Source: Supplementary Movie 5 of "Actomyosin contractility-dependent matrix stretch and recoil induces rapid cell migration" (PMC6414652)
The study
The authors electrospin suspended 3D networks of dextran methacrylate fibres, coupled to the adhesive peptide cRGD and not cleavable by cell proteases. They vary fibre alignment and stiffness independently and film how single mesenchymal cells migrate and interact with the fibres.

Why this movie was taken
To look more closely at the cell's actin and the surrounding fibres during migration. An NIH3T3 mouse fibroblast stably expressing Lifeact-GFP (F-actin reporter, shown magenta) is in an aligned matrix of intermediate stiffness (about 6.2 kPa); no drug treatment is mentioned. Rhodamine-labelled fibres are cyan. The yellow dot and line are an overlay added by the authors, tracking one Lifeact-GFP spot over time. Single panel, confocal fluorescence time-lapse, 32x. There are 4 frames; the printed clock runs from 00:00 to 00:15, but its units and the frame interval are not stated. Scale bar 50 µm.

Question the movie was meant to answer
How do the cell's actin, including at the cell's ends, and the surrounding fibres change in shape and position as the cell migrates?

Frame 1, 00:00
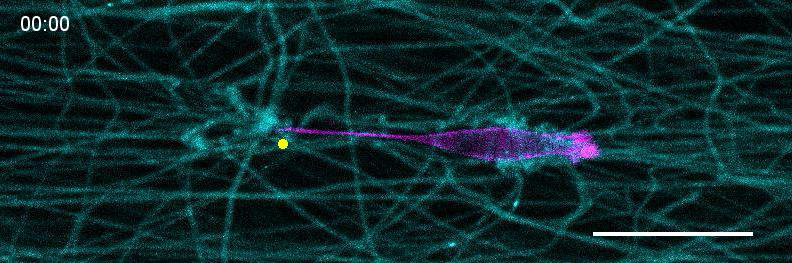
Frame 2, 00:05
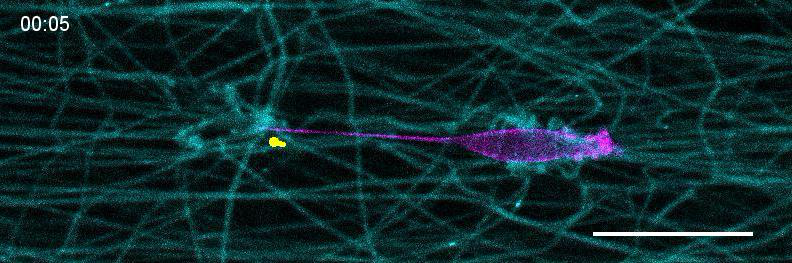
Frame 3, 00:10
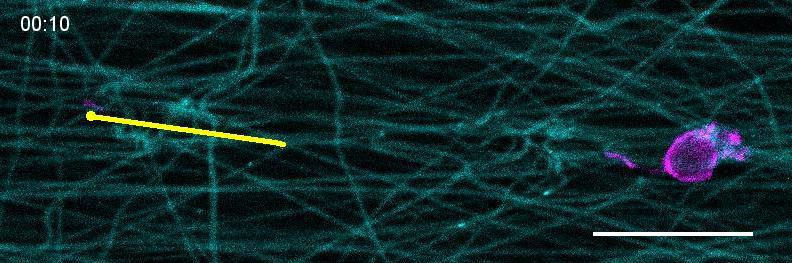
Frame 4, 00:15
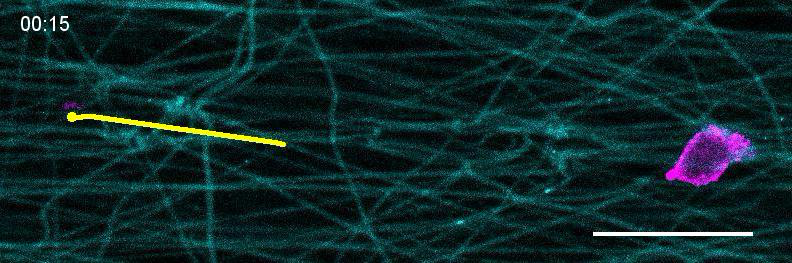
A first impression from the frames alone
Rear grip loosens before failure: the tail loses Lifeact while the tangle and tip creep backward. Seen: from 00:00 to 00:05 the body moves forward and the tail lengthens from about 45 to 58 µm. Yet the tangle eases back 1-2 µm and the tip about 3-4 µm, away from the body. The earlier notes estimate that Lifeact per unit tail length falls by about 40%, more than stretching alone would dilute it. A tail pulled harder on a fixed anchor should draw the tangle forward. Inference: tail actin was disassembling, draining into the body or yielding, so tension fell slightly and the matrix began to win before the large failure. This would be a precursor that predicts rupture, distinct from simple adhesion overload. One interval and possible focus change limit confidence.

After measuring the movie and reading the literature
Matrix slips back slightly before a tail breaks
In two of four filmed slingshot events, fibres or adhesions behind the cell slid back by roughly one to two micrometres or more in the five minutes before the tail let go; in the one cell with an actin label the tail dimmed only as much as its stretching predicts, so actin loss is not needed.

First, what could not be tested: no force, no volume marker beside Lifeact, and one five-minute interval before rupture. The count is also against a general rule: backward creep is seen in 2 of 4 testable slingshot events.

In this cell the creep is there. The tangle core moves back about 1 µm, other knots 1.3-1.6 µm and the matrix behind about 2 µm, while fibres beside the body move forward. Global shift is near zero, and sharpness and core brightness hold. The rear field resembles the later recoil (r=0.86, 13 overlapping selected windows; 0.65 over all 28). Against this, shifts of about 1 µm also cover the field between the last two frames, so jitter or load redistribution stays a rival. The tip moves back 3-6 µm depending on threshold, and the fragment ends behind the tangle, which is therefore not the whole anchor.

The actin claim fails. The tail becomes 1.31-1.38 times longer, which predicts per-length Lifeact of 0.72-0.77; measured 0.70-0.81. Total tail Lifeact is 0.96-1.10 over 25 definitions, and 0.93-0.96 in an earlier trace. The rear half falls to 0.82-1.00 and one spot dims strongly, so local loss or defocus cannot be excluded, but disassembly is not needed.

In Movie 6 paxillin windows on the future remnant mostly drift back, by 1.1-3.8 µm (upper value at the search limit) in the last interval before rupture, against about 0.4 µm in far fibres. Its neck dims in a cytoplasm marker, at fixed positions while the neck moves forward. In Movies 2 and 4 the rear mostly still moves toward the cell before recoil. Movie 3 cannot be tested.

I hold partial yielding of the rear link at about 50%. Seen: backward motion and a longer tail with conserved Lifeact. Inferred: yielding. Untested: a tension drop, its cause, and whether it predicts rupture.

The source paper shows these frames in Supplementary Fig 5 and marks only the remnants. The passages read call rupture simultaneous with recoil at critical tension, and Fig 4d rises until recoil in one bead pair, which goes against an early release. Figs 1, 2, 3 and 6 were not viewed. Five searches found no such precursor, which is weak evidence of absence; the nearest other opened paper is a critical-stress model. What is left as new is a small early back-slip in two cells, a plausible form of gradual failure and of modest interest.

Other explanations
Load redistribution, frame jitter or matrix plasticity, about 17%. For: 1 µm field shifts in pair 3-4; the front also draws in matrix. Against: near-zero global shift and opposite signs in pair 1-2.

Focus change, about 15%, mostly for tip and local rear dimming. For: thin plane, threshold-dependent tip. Against: fibre sharpness and core brightness steady.

Tail sliding past the tangle, about 10%. For: tip moves more than core; fragment ends behind the tangle. Against: a slipping tip should move toward the body, and it moves away; it may ride on more compliant fibres.

Actin disassembly or draining (first reader), about 8%. For: rear half 0.82-1.00 and a deep local dip. Against: tail total 0.93-1.10, within what stretching explains. Not excluded: loss masked by actin entering the growing tail from the body.

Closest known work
Nearest: PMC6414652 (source; passages and Figs 4, 5, S5 opened): same event, tail rupture with matrix recoil. It presents failure as sudden, once tension passes a critical level. Left as new: a small backward motion of the rear matrix in the interval before rupture, in 2 of 4 events.
PMC3523968 (opened, passages): model in which tail stress rises to a critical value and the tail detaches; no fibre matrix and no gradual slip in what I read.
PMC10881163 (abstract only): fibroblasts abruptly retract a narrow trailing edge; no matrix displacement.
PMC6299284 (abstract only): vinculin and energy dissipation in stretched fibroblasts; not tail rupture.
Chen's work on glass is known only through the source paper.

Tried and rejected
Excess Lifeact loss: not needed. First trace contaminated by the yellow dot, discarded. Bleaching: whole-cell total 453k and 466k. Draining: body total rises about 37k, far more than the tail's loss of about 4k in that trace, so the rise is not evidence of drainage. Movie 2, last interval: rear +0.3 to +1.2 µm, toward the cell, at the tail level. Movie 4, last interval: left-most window -0.6, next two about +2 µm toward the cell, weak matches elsewhere and frame jitter of 2-3 µm. Movie 3: zero readings for the cropped tangle are uninformative. Recoil matching of the upper knot hit the search limit, as did several Movie 6 windows (2.1 µm in a check, 3.8); limit values are not exact.

